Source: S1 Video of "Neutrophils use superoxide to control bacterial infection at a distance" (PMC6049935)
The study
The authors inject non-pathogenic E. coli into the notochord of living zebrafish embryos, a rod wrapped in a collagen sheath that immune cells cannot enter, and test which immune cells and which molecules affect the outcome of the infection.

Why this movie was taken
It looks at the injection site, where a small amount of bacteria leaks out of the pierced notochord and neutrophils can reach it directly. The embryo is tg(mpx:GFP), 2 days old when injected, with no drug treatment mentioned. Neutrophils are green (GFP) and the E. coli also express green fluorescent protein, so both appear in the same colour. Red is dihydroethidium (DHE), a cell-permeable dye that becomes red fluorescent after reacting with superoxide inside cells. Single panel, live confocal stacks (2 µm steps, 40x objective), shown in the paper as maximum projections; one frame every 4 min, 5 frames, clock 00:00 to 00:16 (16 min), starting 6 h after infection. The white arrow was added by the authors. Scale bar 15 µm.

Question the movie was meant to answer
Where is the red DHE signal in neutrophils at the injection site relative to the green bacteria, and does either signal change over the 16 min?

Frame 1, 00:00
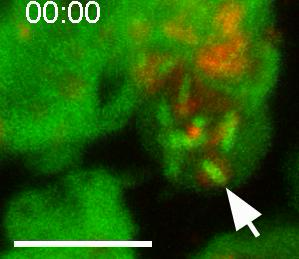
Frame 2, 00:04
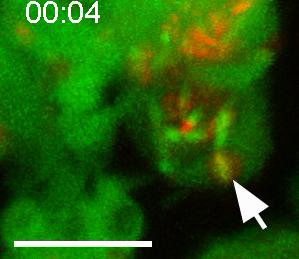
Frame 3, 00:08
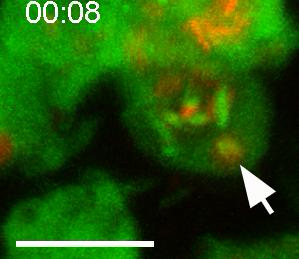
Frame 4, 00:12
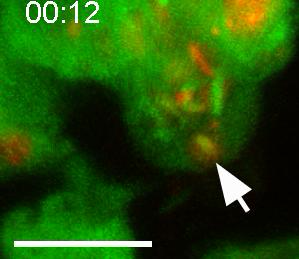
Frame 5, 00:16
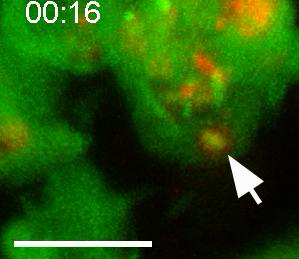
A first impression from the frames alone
GFP loss and DHE gain on one bacterium fall in the same 4 min, then both stop, leaving a persistent GFP remnant. Seen: a sharp GFP rod in a wider DHE zone at 00:00 becomes dim with more DHE over it at 00:04, then a blunt remnant persists from 00:08 to 00:16 inside a filled DHE-positive compartment. The change is step-like rather than a steady decay, and the remaining GFP never fills the compartment. Known: oxidised DHE binds nucleic acids, and an intact bacterial envelope should limit its entry. Inference: the envelope may fail abruptly, letting dye reach the DNA while part of the GFP is quenched or lost and the cell body stays in place. Tilt, defocus and projection overlap remain possible, and death is not shown.

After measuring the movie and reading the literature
One swallowed bacterium dims as it turns red
In a living fish, one bacterium inside a white blood cell lost about 40% of its green fluorescence within four minutes while a red oxidation-sensitive dye built up on it, but the other five bacteria followed in the same cell did not clearly do the same.

First, what cannot be shown: envelope failure, dye on DNA and death have no marker here; only projections exist, so 3D totals cannot be measured; and the robust paired event occurs in 1 of 6 followed bacteria, in one movie with no control movie.

Neutrophils kill engulfed bacteria in a phagosome filled with oxidants and membrane-damaging proteins. This movie follows a green E. coli in a neutrophil of a living zebrafish, with DHE reporting superoxide in red.

For the arrowed bacterium the coincidence is there. Its compartment's green integral falls to 0.62 by 00:04 and stays near 0.5 from 00:08 to 00:16. Red on the bacterium rises 1.6-fold in the first interval and stays at 1.4-1.6, against about 1.1-fold elsewhere in the compartment. The brightest red patch, chosen without using green, also rises from 65 to 105, and shifting the channels does not remove the gain. The dim rod does not fill the compartment. A neighbour's raw green stays steady, which excludes bleaching and rescaling.

Several results go the other way. Green falls further at 00:08, and its peak then climbs back to the 00:04 level. A step cannot be told from a fast decay to a plateau. The rod turns and shortens, and with 2 µm slices an unlucky slice position can halve its peak in one frame. Across six rods and 24 intervals, paired changes occur 1 time (raw) or 3 times (background-subtracted, about what chance gives), while 11 intervals show one change without the other. Overlapping objects blur those rods, but there is no sign of a general rule.

My reading, for this bacterium only, is a real partial loss or quenching of GFP with oxidised DHE accumulating on or in the cell. Membrane failure is one cause; oxidant quenching in an intact cell is another, since redox probes in phagocytosed E. coli oxidise within seconds.

The paper states that green E. coli were lysed within 20 minutes, and Fig 5C shows this bacterium in four of five frames. Fig 6, S9 and S10 carry no single-bacterium kinetics. Minute-scale GFP loss, shortening and dye entry are known in single E. coli under LL-37, and GFP loss in human neutrophils after outer-membrane damage. Ten searches found no paired DHE-GFP course. What remains new is the pairing in one bacterium: a small, ordinary-kind observation.

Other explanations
1. Focus, tilt and slice sampling as the main cause of green loss (about 25-30%). For: the rod turns and shortens, the peak rebounds after 00:08, and in my model slice offset alone can cut a flat rod's peak to 0.45-0.65. Against: tilt mostly raises the modelled peak, green stays low in 4 of 4 later stacks, red rises.
2. GFP quenched by oxidant or acid in a bacterium with an intact envelope, DHE oxidised in or on it (about 35%; overlaps the best explanation). For: bacterial cytosolic probes are oxidised within seconds of phagocytosis, and that paper cites GFP bleaching as evidence of cytoplasmic HOCl. Against: nothing here excludes it.
3. Channel misregistration or movement between channels (about 5%). Against: red on the rod barely changes at the best red-green shift (52.6 to 54.4 in frame 1, 87.1 to 86.6 in frame 2), and the brightest red patch rises independently. For: best shifts of 4-5 px in frames 1 and 3, though flat red makes these uncertain.
4. A second red object projected over the rod (about 15%). For: such overlaps give red rises on other rods, such as the right rod at 00:16, 1.99-fold raw. Against: red stays with the compartment in the four later frames.
5. Bleaching or display rescaling: rejected by the right rod.

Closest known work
Nearest for this bacterium: PMC6049935 (source, opened): reports its lysis within 20 min and DHE in its phagosome. Left as new: only that red concentrates on the bacterium in the interval in which most green is lost, in 1 bacterium, and that a dim rod persists.
Nearest single-cell result: PMC5509375 (opened): E. coli under LL-37 lose periplasmic GFP over 2-3 min with shrinkage, and Sytox enters within 5 min. Differs: purified peptide, periplasmic GFP, no phagosome, no DHE.
PMC7886145 (opened): E. coli with cytosolic GFP lose GFP and rod shape in human neutrophils after MAC damage; in serum an impermeable DNA dye marks inner-membrane damage. Against a simple leak: it cites that MAC can kill without cytosolic GFP leakage. Differs: no paired time course on one bacterium in a phagosome, no DHE.
PMC5839695 (opened): roGFP2 in E. coli oxidised within seconds of phagocytosis; cites GFP bleaching. Differs: in vitro, ratio probe.
PMC12444860 (opened): zebrafish neutrophil phagosomes, PI3K pulses; passages read do not cover this. PMC7873122 (opened): HOCl review. PMC10952784 (opened): no match for GFP or DHE terms.

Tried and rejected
Rejected: bleaching and rescaling (right rod); saturation of green; bleed-through (wrong sign); compartment-wide DHE rise as the sole change (about 1.1-fold outside the rod); channel misregistration as the cause of red gain; constant decay to zero. Not separable: pure step against fast decay to plateau. Came out against a general claim: coupling across rods, 3 of 24 intervals against about 3.0 expected by chance (subtracted), 1 of 24 (raw). The two extra subtracted-only hits are central rods at 00:04-00:08 and 00:08-00:12, where background and neighbours change; not counted. Upper small rod: red 63 to 101 at 00:00-00:04 with almost no green change, next to the red hotspot. Lower left rod: green contrast falls mostly because background rises (21 to 71), with little red. The first reader's "cell body stays in place" is loose: the rod turns and shortens.

